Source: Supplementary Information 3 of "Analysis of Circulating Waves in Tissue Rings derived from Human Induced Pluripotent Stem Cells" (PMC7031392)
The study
The authors grow cardiomyocytes derived from human induced pluripotent stem cells (hiPSC-CMs) in PDMS wells of 8 mm inner diameter with a central pillar. The cells gather around the pillar and form a three-dimensional tissue ring within 2 days. A mathematical model of a ring-shaped cable of cells is used to analyse electrical activity in rings of different diameters.

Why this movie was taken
It appears to be one of the experimental recordings of living rings. The cells express the calcium sensor GCaMP3 (shown green, brighter when calcium rises). Single panel, one whole ring, fluorescence microscope with a CCD camera, 8 × 8 pixel binning. The methods give a recording rate of 30 frames per second; playback timing is not confirmed. No clock or scale bar. The file is not described individually: pillar diameter (1, 3 or 5 mm rings were used) and culture day (possibly day 6) are uncertain. No external pacing is described.

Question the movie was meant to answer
How does the calcium signal vary around the ring and over time?

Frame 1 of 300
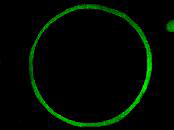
The tissue is a closed cable of human cardiomyocytes, made from induced pluripotent stem cells that gathered around a pillar and joined into an unbroken ring. In cardiomyocytes generally, an action potential opens L-type calcium channels, the entering calcium triggers further release from the sarcoplasmic reticulum, and the rise drives contraction before pumps and exchangers clear it. Gap junctions pass the depolarisation to neighbouring cells. GCaMP3 reports the calcium step, so it follows electrical activity indirectly and with some lag.

A closed loop allows two broad behaviours. A spontaneous pacemaker site could launch two wavefronts that collide and die on the far side, or a single wave could circulate and re-excite its own path, provided the circuit is longer than conduction velocity multiplied by refractory period. With no pacing described, the movie can show which of these the tissue sustains.

At this moment the GCaMP3 signal is uneven: the right flank is strongest, with weaker elevations at the top and lower left, and dimmer tissue in the upper right and along the left flank. The elevated stretches probably hold cells in mid-transient while others have recovered or await activation. However, the right flank is also somewhat thicker, so tissue mass or sensor expression could contribute, and one frame cannot give direction. A separate small cluster of cells outside the ring also carries sensor.

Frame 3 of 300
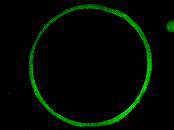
The ring is conducting activation in one rotational sense, probably as more than one travelling wave. Calcium rises in the upper-right stretch that was weak and in the lower part of the left flank, while it falls in the upper left and at the bottom. On the right, the strongest GCaMP3 signal shifts down toward the lower right. All these changes fit a clockwise displacement of roughly a fifteenth of the circumference in two frames, or about 67 ms if the stated recording rate holds.

Cells ahead of each wave are probably being depolarised through gap junctions and releasing calcium, while those behind clear it and recover. Tissue thickness alone cannot explain a moving pattern, although it may still set how bright each stretch looks.

Two fronts leaving a pacemaker should run in opposite directions, so this favours re-entry, perhaps with several waves sharing the loop. Complete laps are still needed to establish that and to count the waves.

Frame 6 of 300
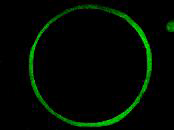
The ring now appears to carry three activation waves, all travelling clockwise. GCaMP3 rises ahead of each one: down the right flank, through the bottom toward the lower left, and up the left flank into the upper left. Calcium falls behind them at the top, in the lower left flank and in part of the lower right. The three dimmer stretches are probably cells clearing calcium through SERCA and sodium-calcium exchange, and regaining excitability before the next front arrives.

Each front advances steadily by about a tenth of the circumference in three frames, or 100 ms at the stated rate. If that speed holds, a lap takes roughly 1 s, and each cell would fire about three times per second.

Three waves fit only if each needs no more than about a third of the loop, implying slow conduction, short refractoriness or both. No opposing front or collision appears, which further favours re-entry, although no wave has completed a lap.

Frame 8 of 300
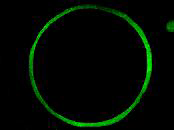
The three activation waves keep running clockwise without pausing or merging, so the tissue ahead of each front has recovered enough to conduct again. The GCaMP3 crest on the right flank moves from the upper right to the middle of that flank, the bottom crest passes the lowest point, and the left one climbs into the upper left. Each covers roughly a fifteenth of the loop in two frames, about 67 ms at the stated rate, which supports the earlier estimate of around 1 s per lap.

The dim stretches of recovering cells travel with the waves: the one at the top shifts to the upper right as calcium falls there. The left crest stays weaker than the right yet advances at a similar pace. Its lower signal therefore probably reflects thinner tissue or less sensor rather than failing conduction.

This wave is now in the thinnest part of the cable, the upper left, and is approaching the dim stretch at the top, where passage would show continuity through one of the loop's weakest-looking parts.

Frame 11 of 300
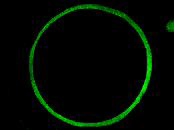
The left activation wave has crossed the dim stretch at the top, so those cells are coupled well enough to carry activation onward. GCaMP3 rises first at the top, then begins rising in the weak upper-right segment, with no obvious pause. The other two waves keep pace: one advances through the narrow lower-right tissue, while the other leaves the bottom and climbs into the lower left flank.

On the right, calcium rises over a short distance at the front and falls more gradually behind it. This probably reflects rapid, triggered sarcoplasmic reticulum release followed by slower clearance, although GCaMP3's own slow decay would lengthen the tail.

The weak upper right and left flank again resemble the starting pattern. Each wave has probably moved about a third of a lap into its predecessor's place, which fits a local firing interval near 0.33 s at the stated recording rate. That supports three-wave re-entry, but no single wave has yet completed the circuit.

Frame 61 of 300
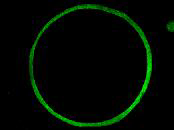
The three-wave rhythm has become a stable tachycardia: after 50 frames the same stretches of the ring are active and recovering, with similar GCaMP3 levels. Over the latest ten frames, the upper-right cells fire as a front arrives from the top, and the transient then passes down the right flank. The waves ahead of it cross the bottom and climb the left flank, each moving about a third of a lap into its predecessor's place. Complete circuits now occur: a front that activates the top near frame 19 returns there about 30 frames later, 1.0 s at the stated rate, after exciting every segment in turn.

This establishes sustained circulation and strongly supports re-entry. Recovered tissue probably meets the next front before its own pacemaker activity reaches threshold, so circulation sets the rate. No alternation or slowing between beats is evident.

The separate cell cluster instead loses about a third of its GCaMP3 signal, mostly within the first 30 frames, without pulsing at the ring's rate. It was probably clearing calcium from a discharge just before the recording began. It appears to lack electrical contact with the ring, which argues against a shared stimulus driving both.

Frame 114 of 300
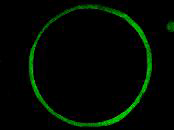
The tissue holds its three-wave re-entry without measurable drift. The GCaMP3 pattern seen at frame 61 recurs every 10 frames and by now has advanced about a third of a cycle beyond its fifth return, as a 53-frame gap predicts; the latest cycle closes in the same 10 frames (0.33 s at the stated rate). Had one wave blocked, the remaining two would probably stretch the local interval toward 0.5 s, so the constant period argues that all three survive.

Cells around the ring go from dim to bright in about four frames, then fade over about six. This fits fast triggered release followed by slower clearance, but GCaMP3 itself takes about 0.22 s to decay in beating neonatal cardiomyocytes (PMC4630588), so the fade may be set largely by the sensor. The dim phase is no brighter than before, giving no sign of progressive calcium overload.

The fronts also stay evenly spaced in time. Excitable-ring models suggest why: a front following too closely meets partly recovered tissue and slows, restoring the gap. That could be stabilising this ring, but the movie does not test it. The separate cluster shows no pulsing in step with the ring.

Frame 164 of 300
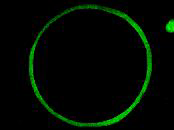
The separate cluster is firing on its own, while the ring's three-wave re-entry continues undisturbed. Its cells stay dim until frame 160, then GCaMP3 climbs from frame 161 and is still rising now, about 0.1 s later at the stated rate. The whole visible cluster brightens together, within about one frame. These are therefore living, excitable cells, probably cardiomyocytes, releasing calcium nearly simultaneously.

The previous crest passed the adjacent upper-right tissue about five frames before this rise, and the next front reaches that tissue only after the cluster has already started. Many earlier crests passed without exciting it, and the firing does not visibly shift the ring's wave positions. A dark gap of roughly 1 mm separates them, if this is a 5 mm ring. This strengthens the case for electrical isolation, although occasional conduction through an unseen, weak bridge remains possible.

The cluster serves as an informal control. If its origin is the same, its sparse firing probably reflects slow intrinsic automaticity, which would support circulation rather than fast pacemaking as what sets the ring's rate of about three beats per second. The ring's period, wave spacing and signal levels remain close to those at frame 114.

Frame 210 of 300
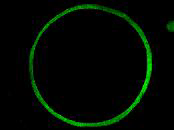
The separate cluster has returned to rest while the ring keeps its three-wave re-entry. The cluster's GCaMP3 signal peaks near frame 167, falls to half by about frame 175 and is close to its resting level by frame 200. It does not fire again, even as front after front passes the adjacent upper-right flank, which again argues against beat-by-beat coupling.

The ring's frame-164 pattern returned 40 frames later, four 10-frame cycles, so the period has not drifted, and the cluster's discharge left no mark on it. By now each wave has made about seven laps in roughly 7 s at the stated rate.

The cluster swings nearly fourfold from rest to peak, whereas ring cells swing only about 1.5- to 2.2-fold. At about three beats per second, ring cells are probably re-excited before calcium is fully cleared and sarcoplasmic reticulum stores refill, while the cluster has a long rest. GCaMP3's slow decay would also blunt fast transients, the cluster's brightest points reach the top of the recorded range, and thickness or sensor level may differ, so this comparison is only suggestive.

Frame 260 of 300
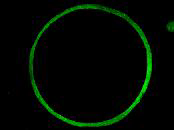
The ring still sustains three-wave re-entry, with no visible slowing, block or loss of a wave. Its GCaMP3 pattern matches frame 210 after 50 frames, or five cycles, and the period has stayed within a few tenths of a per cent. In the latest cycle, each clockwise front again moves about a third of a lap into its predecessor's place, crossing the dim top and exciting the upper right. That regularity suggests every segment recovers before the next front arrives, with conduction and recovery in a steady balance.

The ring is probably one of the 5 mm ones, since it measures about 5 mm across if magnification matches the study's recording that shows the well edge. Its path is then near 16 mm, giving an average of about 1.6 cm/s and roughly 5 mm between fronts. The pace is not uniform: fronts run at about 2 cm/s through the upper left and top, and about 1.2 cm/s between the lower right and the bottom, with the same profile on every lap. In similar rings, circulating waves travel near 2 cm/s against about 6 cm/s during slow spontaneous beating (PMC7070090), so running into partly recovered cells probably explains much of the slowness, on top of immature coupling or low sodium current.

The separate cluster stays quiet throughout this cycle, again out of step with the ring.

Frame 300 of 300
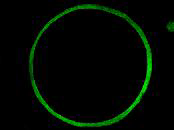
The ring ends the recording still in three-wave re-entry: the GCaMP3 pattern of frame 260 returns after 40 frames, or four cycles. In the last cycle, upper-right cells start recovering, fire over about four frames, and pass the crest down the right flank as calcium falls behind it. Over the movie each wave has made about ten laps in 10 s, if 30 frames per second is correct.

Around the ring, then, calcium varies as three successive transients; at any one point it oscillates about three times per second. A focal pacemaker would need permanent block on one side to mimic this, and its waves should stop there, yet every segment hands the front to the next with no break. In excitable rings, the number of waves persists unless one blocks or a new one is triggered, which probably explains the stability.

The cluster stays quiet throughout this cycle. How the tachycardia began remains unknown. In a model of similar rings, short-lived waves start and collide while cell coupling strengthens, until a fixed number of circulating waves is left (PMC7070090); transient one-way block is another possibility. Nothing here shows it ending spontaneously.

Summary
The tissue is a closed loop of coupled human cardiomyocytes that keeps re-exciting itself. Each front probably depolarises the cells ahead through gap junctions; their calcium rises, reported by GCaMP3, then falls as it is cleared, and they recover before the next front. Three waves run clockwise throughout the movie. Each takes its predecessor's place in 10 frames (0.33 s at the stated 30 frames per second), and a lap takes 29.9 frames, about 1 s. The rhythm of three beats per second lasts all 10 s, with a period steady to a few tenths of a per cent, about 30 beats at every point and roughly ten laps per wave. No block, collision, alternation or lost wave occurs. Overall signal falls by about 5%, probably bleaching.

The kymograph crosses only the separate cluster. It shows one abrupt transient, starting at frame 161, peaking near frame 167, above half-height for about 13 frames and nearly over by frame 200, with no pulsing at the ring's rate. The cluster also fades over the first 30 or so frames, as it does after this transient, so it probably fired shortly before the recording began.

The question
The movie answers this clearly for the overall pattern and partly for mechanism. Around the ring, calcium forms three successive crests separated by recovering tissue; at any one point it rises over about four frames and falls over about six, three times per second. GCaMP3's slow decay may set much of that fall (PMC4630588). A front can be followed through nine consecutive laps, which makes re-entry by far the best explanation. Voltage was not measured and initiation was not recorded. Absolute speed depends on playback timing and ring size; comparison with the study's other recordings points to a 5 mm ring and an average near 1.6 cm/s.

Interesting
First, the cluster fires once while the ring beats 30 times; if its opening fade follows an earlier discharge, its interval is about 6 s (0.17 Hz). Similar rings without circulating waves beat at 0.21 Hz (PMC7070090), so the cluster probably shows the cells' own slow automaticity and supports circulation as the ring's rate-setter. Confidence is moderate, because the cluster's origin and size differ. Cutting the ring should abolish the fast rhythm and reveal its intrinsic rate.

Second, the number of waves seems to fit the space available. The study's two smaller rings carry one and two waves, running the opposite way, at about 2.6 and 2.9 beats per second, close to the 3.0 here. Local rate is thus similar although the path lengthens severalfold, as if recovery time limits how many waves fit. Confidence is low to moderate with one ring of each size shown; rings of a given size can hold different numbers of waves (PMC7070090). The cluster's transient, above half-height for over 0.4 s, outlasts the ring's whole cycle, so ring cells may shorten theirs at high rate, though sensor kinetics and saturation could distort this. Pacing with voltage and calcium dyes would test it.

Third, conduction speed varies about 1.7-fold around the ring, identically on every lap. The thin upper left and dim top conduct fastest, and the bright, thicker stretch between the lower right and the bottom slowest. Weak signal there therefore means less tissue or sensor, not poor coupling. Confidence is moderate, since calcium onset stands in for voltage. Faster voltage mapping, then connexin-43 and troponin staining, could find what slows the lower right.

